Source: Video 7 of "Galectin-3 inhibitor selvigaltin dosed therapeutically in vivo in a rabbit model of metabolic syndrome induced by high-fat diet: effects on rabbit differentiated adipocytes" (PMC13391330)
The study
Male New Zealand White rabbits ate regular or high-fat diet for 12 weeks; some high-fat animals received oral selvigaltin (0.3, 1.0 or 5.0 mg/kg) in the last four weeks. Preadipocytes from visceral fat were cultured, differentiated into adipocytes in vitro, and their mitochondria, oxidative state and lipid storage were examined.

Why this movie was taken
It appears to be one of the oxidative-stress ("ROS") time-lapses, one per animal group; the frame count and appearance fit, but the file is unlabelled and the group is unknown. Live cells were loaded with dihydroethidium (DHE, 10 µM, 30 min), which on oxidation by superoxide becomes a fluorescent product that binds nuclear DNA. Single panel; the dark-grey, red, yellow and white scale appears to be false colour for increasing intensity. 63× oil objective, one frame every 15 s, 13 frames over 180 s. No scale bar or clock.

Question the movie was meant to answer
How does the DHE signal, particularly in the nucleus, behave over three minutes in these cells?

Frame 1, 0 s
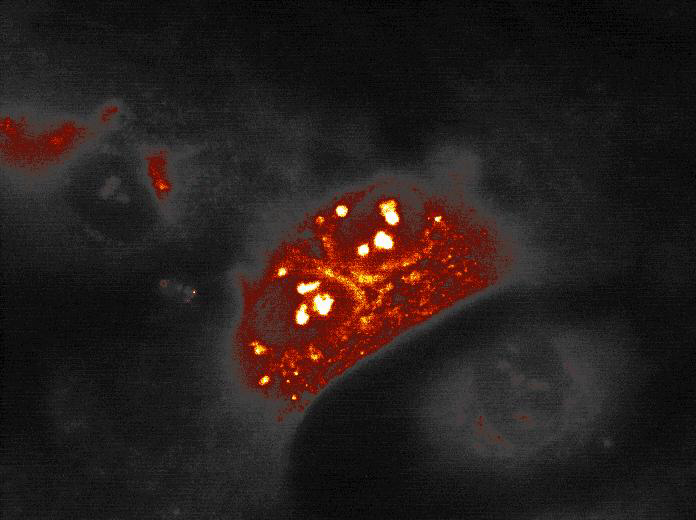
These are live rabbit visceral preadipocytes or the adipocytes differentiated from them, loaded with DHE to ask how much oxidant they make. Respiring mitochondria and NADPH oxidases release superoxide, which superoxide dismutases normally clear; the superoxide that instead meets DHE yields a cationic fluorescent product that lodges in nucleic acids. Other oxidants and autoxidation also convert DHE, so the signal reports general oxidation more than superoxide alone, and the film will follow whether it builds up over three minutes.

One cell already holds far more oxidized dye than its neighbours. It seems to contain two rounded nuclei, so it is probably binucleate, though two tightly pressed cells are possible. In each nucleus the product is concentrated in a few compact bodies, most likely RNA-rich nucleoli, while the surrounding nucleoplasm stays dim, so the chromatin is not yet heavily labelled. Between and around the nuclei the cytoplasm carries a bright network and granules, plausibly mitochondria, whose membrane potential draws in the cation, with lysosomes possible for the granules. Neighbouring cells show similar nucleolus-like bodies only faintly, indicating less oxidation, less dye uptake, or a different focal depth. Since loading came first, this brightness is accumulated history, not a current rate.

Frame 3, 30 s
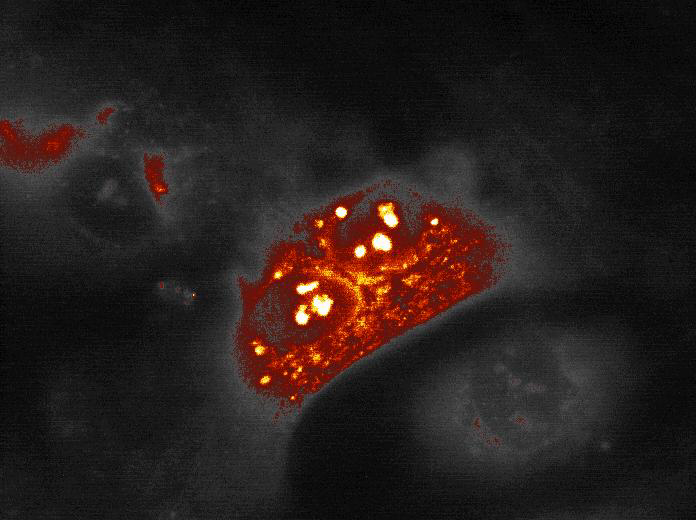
The bright cell keeps its oxidized dye in the same places over these 30 s, with no visible surge of new product. The nucleolus-like bodies keep their number, shape and arrangement, as expected if the cation stays bound to RNA. They already sit at the top of the intensity scale, so a further rise there could be hidden. The nucleoplasm is more informative: it stays dim in both nuclei, so oxidized dye is not visibly spreading onto chromatin.

The cytoplasm changes more. Its granules and short strands look sharper and more numerous away from the nuclei, and the network hugging the lower nucleus forms a clearer rim. Organelles are probably shifting along the cytoskeleton, but a small focus change would give the same result. The faint patches in neighbouring cells weaken slightly, which argues against a general rise in oxidation; bleaching or defocus could mask a slow one.

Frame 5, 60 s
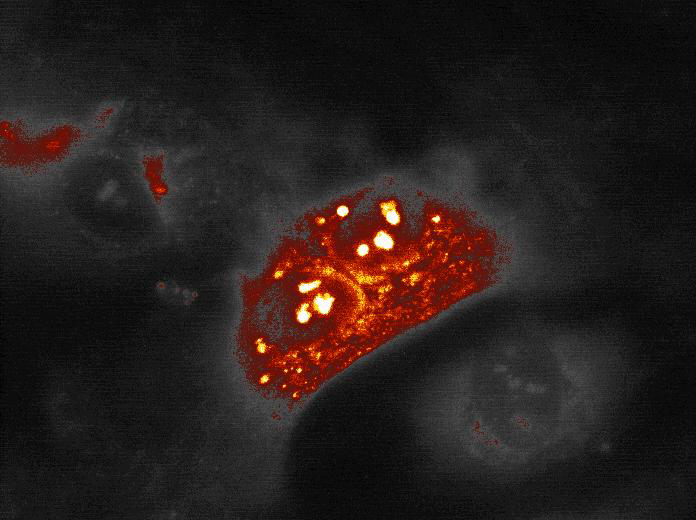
The bright cell still shows no oxidative burst: over this half-minute its oxidized dye stays bound where it was, while the organelles holding it keep moving. The saturated nucleolus-like bodies keep their number and shapes, and the nucleoplasm stays mostly dim, so there is no clear transfer of product onto chromatin.

Both nuclei travel together, by roughly 3% of a nuclear length, away from the cell's lower end. They carry their bodies with them, while the neighbouring cells hardly shift. At least one of the large granules at the lower end travels with the nuclei and the cell margin beside it draws back a little, so the rear of the cell is probably being pulled along by the cytoskeleton rather than the nuclei moving alone. The cytoplasmic strands rearrange from frame to frame, as mobile mitochondria would, and at the lower end a blurred cluster resolves into separate small granules, perhaps lysosomes or other vesicles.

The faint patches beside the dim neighbour hold nearly constant, so neither bleaching nor general oxidation is evident there. A slight focus change could sharpen the small granules, so they need not be newly oxidized sites.

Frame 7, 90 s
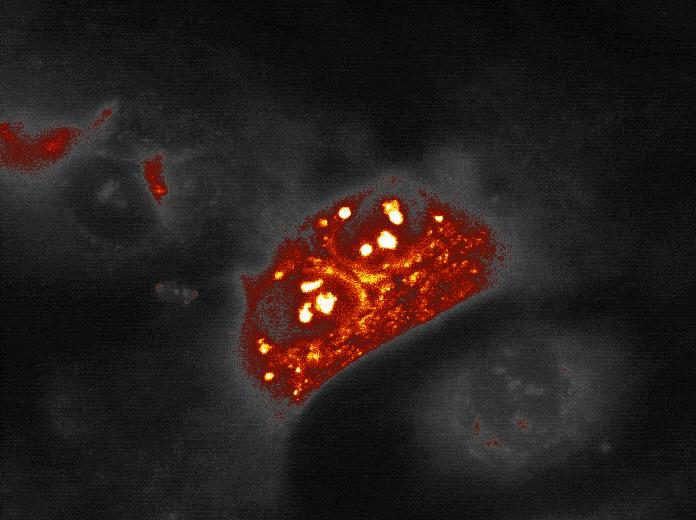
The bright cell keeps drawing away from its lower end, still without a visible oxidative burst. Both nuclei, their nucleolus-like bodies and the large granules at the lower end all move the same way, by roughly 3% of a nuclear length, and the margin at that end retreats with them. Neighbouring cells slip very slightly in a different direction with the stage, so drift cannot explain the movement. Actomyosin tension or a weakening grip on the substrate could pull the rear of the cell along; the mechanism is untested, and so is any effect of illumination.

Within that slow movement the small vesicles and strands rearrange faster. Several fine granules at the lower end disappear or regroup within 15 s and a brighter cluster forms nearby, which fits organelle transport or movement through the focal plane better than local dye oxidation.

The nucleoplasm stays dim around the saturated bodies, so oxidized dye is still not visibly building up on chromatin. The streak beside the dim neighbour is steady or very slightly brighter, so bleaching is not marked.

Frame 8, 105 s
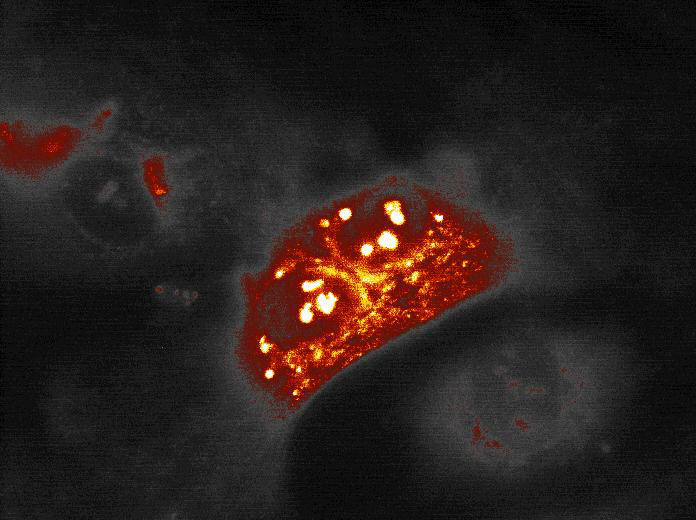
The bright cell gives more signal throughout its interior, but every other cell brightens in the same frame, so this is unlikely to be a burst of superoxide. The network between the two nuclei looks more continuous, the cytoplasm fills in toward the cell's edges, and much of the lower nucleus's nucleoplasm rises from background to the lowest level of clear signal, as if dye were reaching chromatin.

The neighbours argue against that reading. The distant bright patch, the lower neighbour's cytoplasm and nucleus, and even the dimmest background all gain by several per cent, and the bright nucleoplasm gains by about the same fraction. Separate cells do not normally produce oxidant in one shared 15 s step, so a brief rise in illumination or exposure is the likeliest cause. The larger apparent gain in the brightest cytoplasm may reflect the uneven false-colour scale, and some real oxidation there cannot be excluded.

The saturated nucleolus-like bodies keep their number and shapes. The nuclei and the granules at the lower end continue their slow movement away from that end, with one large granule gaining slightly on the nuclei.

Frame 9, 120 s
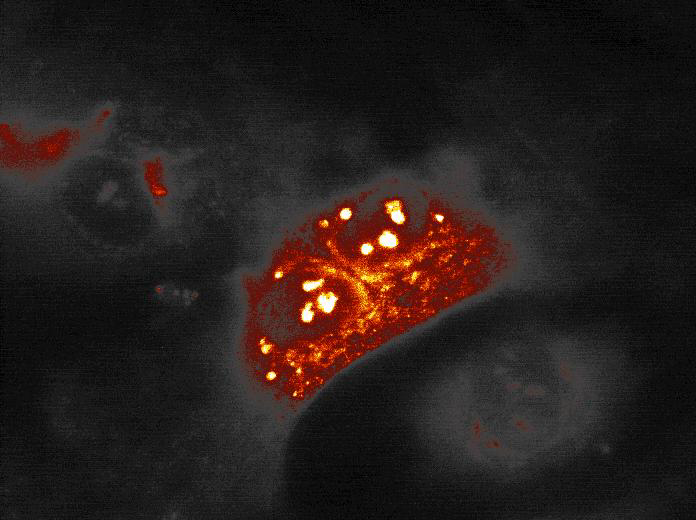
The bright cell loses the broad rise it showed at 105 s, so that rise now looks unlikely to have been a burst of oxidation. The network between the nuclei and the granular cytoplasm dim, the weakly labelled margin recedes, and more of the upper nucleus's nucleoplasm drops back below the clear-signal level. Oxidized DHE bound to nucleic acid is not expected to be reduced or released within 15 s. The patches beside the dim neighbour and the specks in the lower neighbour weaken too, which points to a shared focus or illumination change, with some bleaching possible, rather than oxidant chemistry in one cell. Chromatin therefore shows no lasting gain of product.

The saturated nucleolus-like bodies keep their number and shapes, consistent with dye held on RNA, though saturation could hide a modest loss. Granules at the lower end shift by only a tiny amount, and the fine strands regroup, so organelle movement probably continues while the inward pull is barely detectable.

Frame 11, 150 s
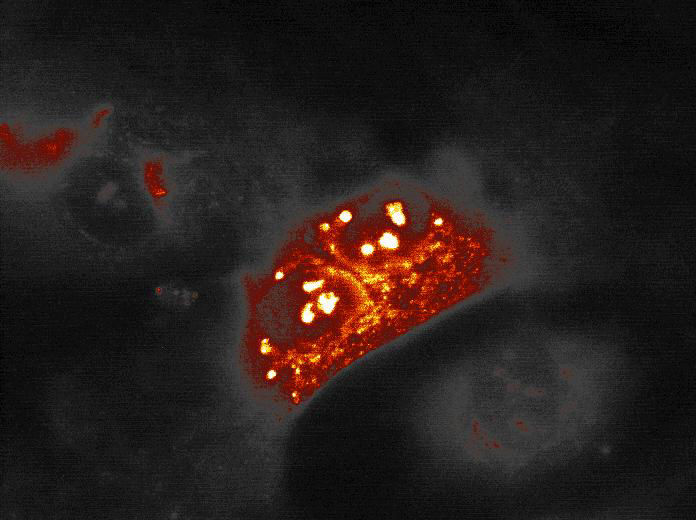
The bright cell's cytoplasmic signal begins to climb while its chromatin does not follow. The network between the nuclei and the granular cytoplasm brighten modestly, and the large granules at the lower end stand out more, while neighbouring cells stay within about a per cent. Organelles packing around the nuclei or new oxidation in mitochondria could both do this; a focus change in this thick cell is also possible.

At the cell's far end beside the upper nucleus, the weakly labelled cytoplasm draws back, mostly by 150 s, but the faint outermost margin stays where it was. Labelled organelles are therefore probably withdrawing inside a stationary edge rather than the edge retracting.

Both nuclei move on together very slightly relative to the neighbours, and the distance between them does not change. The nucleoplasm of both stays dim, so the dye gained around the nuclei is not visibly reaching DNA. Along the lower edge, the small granules regroup without a shared direction, as individually moving vesicles would.

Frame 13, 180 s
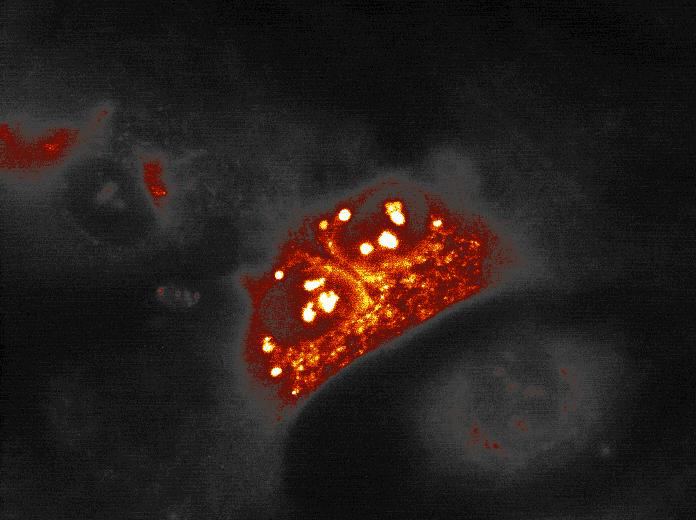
The bright cell ends the film with more oxidized dye showing in its cytoplasm, though with no abrupt burst. The network between the nuclei, the strands beside it and the large lower granules are all brighter than at 120 s, a gradual gain that neighbouring cells hardly share. Ongoing dye oxidation in or near mitochondria is one explanation; organelles crowding together as the cell draws in, or a focus shift, could give the same result. A streak beside the dim neighbour fades by a few per cent, so a general increase in illumination is unlikely.

The larger granules at the lower end creep toward the nuclei, and the two sets of nucleolus-like bodies now close on each other by about 2% of their separation. At the far end beside the upper nucleus, the granular cytoplasm holds its position and the weakly labelled edge stays out.

The lower nucleus shows a crisper dim region, and chromatin gains no lasting visible dye over three minutes. The saturated bodies could hide a modest rise, although the one lobe in the upper nucleus that is not fully saturated does not brighten. Without the group's identity the film cannot speak to diet or selvigaltin.

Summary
Respiring mitochondria and NADPH oxidases make superoxide. What superoxide dismutases do not clear can oxidize DHE into cationic products that bind DNA and double-stranded RNA and then fluoresce far more strongly (PMC6278870), although other oxidants contribute. At 0 s one probably binucleate cell already holds far more oxidized dye than its neighbours. The dye fills compact bodies in both nuclei, most likely nucleoli, and a cytoplasmic network and granules, plausibly mitochondria with some lysosomes; the nucleoplasm stays dim.

The whole field drifts a little, mostly in the first 30 s. Measured against its neighbours, the bright cell moves steadily away from its lower end: both nuclei travel together by roughly a tenth of a nuclear length in three minutes, the large granules behind them follow and gain on them slightly, and the margin at that end retreats. The spacing of the nuclei stays nearly constant, closing by about 2% in the last 30 s. At 105 s every cell and the background brighten by a few per cent and return by 120 s, so that step was most likely illumination or exposure. From 120 to 180 s the bright cell's cytoplasm and larger granules brighten gradually while its neighbours hardly change.

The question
The movie answers this partly. Nuclear signal stays essentially stable over three minutes: the nucleolus-like bodies keep their number and shapes, the one lobe that is not fully saturated does not brighten, and the nucleoplasm remains dim at 0, 60 and 180 s. The only nucleoplasmic gain, at 105 s, is shared by the whole field and reversed at 120 s, so oxidized dye does not visibly accumulate on chromatin. The cytoplasm of the bright cell does gain signal late in the film, which could be slow oxidation, crowding of labelled organelles or a focus change.

Most bodies sit at the top of the intensity scale and could hide a rise or a modest loss, and the false-colour scale is not a linear measure of dye. Other movies in the set are also unlabelled by group; one (Video 8) shows labelled cytoplasm expanding steadily over three minutes, so a slow cytoplasmic rise is not unique to this cell. One strongly labelled cell and an unknown group mean the film says nothing about diet or selvigaltin.

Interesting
1. Oxidized dye favours nucleolus-like bodies over chromatin. This could reflect binding to abundant ribosomal RNA, or limited access to compact DNA. The pattern also appears in other movies of the set, so I am fairly confident of it, less of the identity. Fibrillarin or nucleolin staining, RNase treatment and unsaturated imaging would test it.

2. The brightest cell appears binucleate. Its signal could mean high oxidant production, weak antioxidant defence, greater dye uptake or early damage. Two nuclei are likely but two pressed cells are possible, and one example cannot link binucleation to oxidation. A membrane stain, a viability dye, superoxide scavengers, chromatographic measurement of 2-hydroxyethidium and counts across many cells would help.

3. The nuclei, granules and lower margin of the bright cell move together while neighbouring cells do not. This may be rear retraction in a migrating cell, actomyosin tension or loosening adhesion. Illumination is a possible influence: in other fibroblasts fluorescent light made contractile force relax within seconds (PMC4686977). I am confident of the movement and unsure of its cause. Mitochondrial and lysosomal markers, z-stacks, lower light doses, and blebbistatin or nocodazole would separate these.

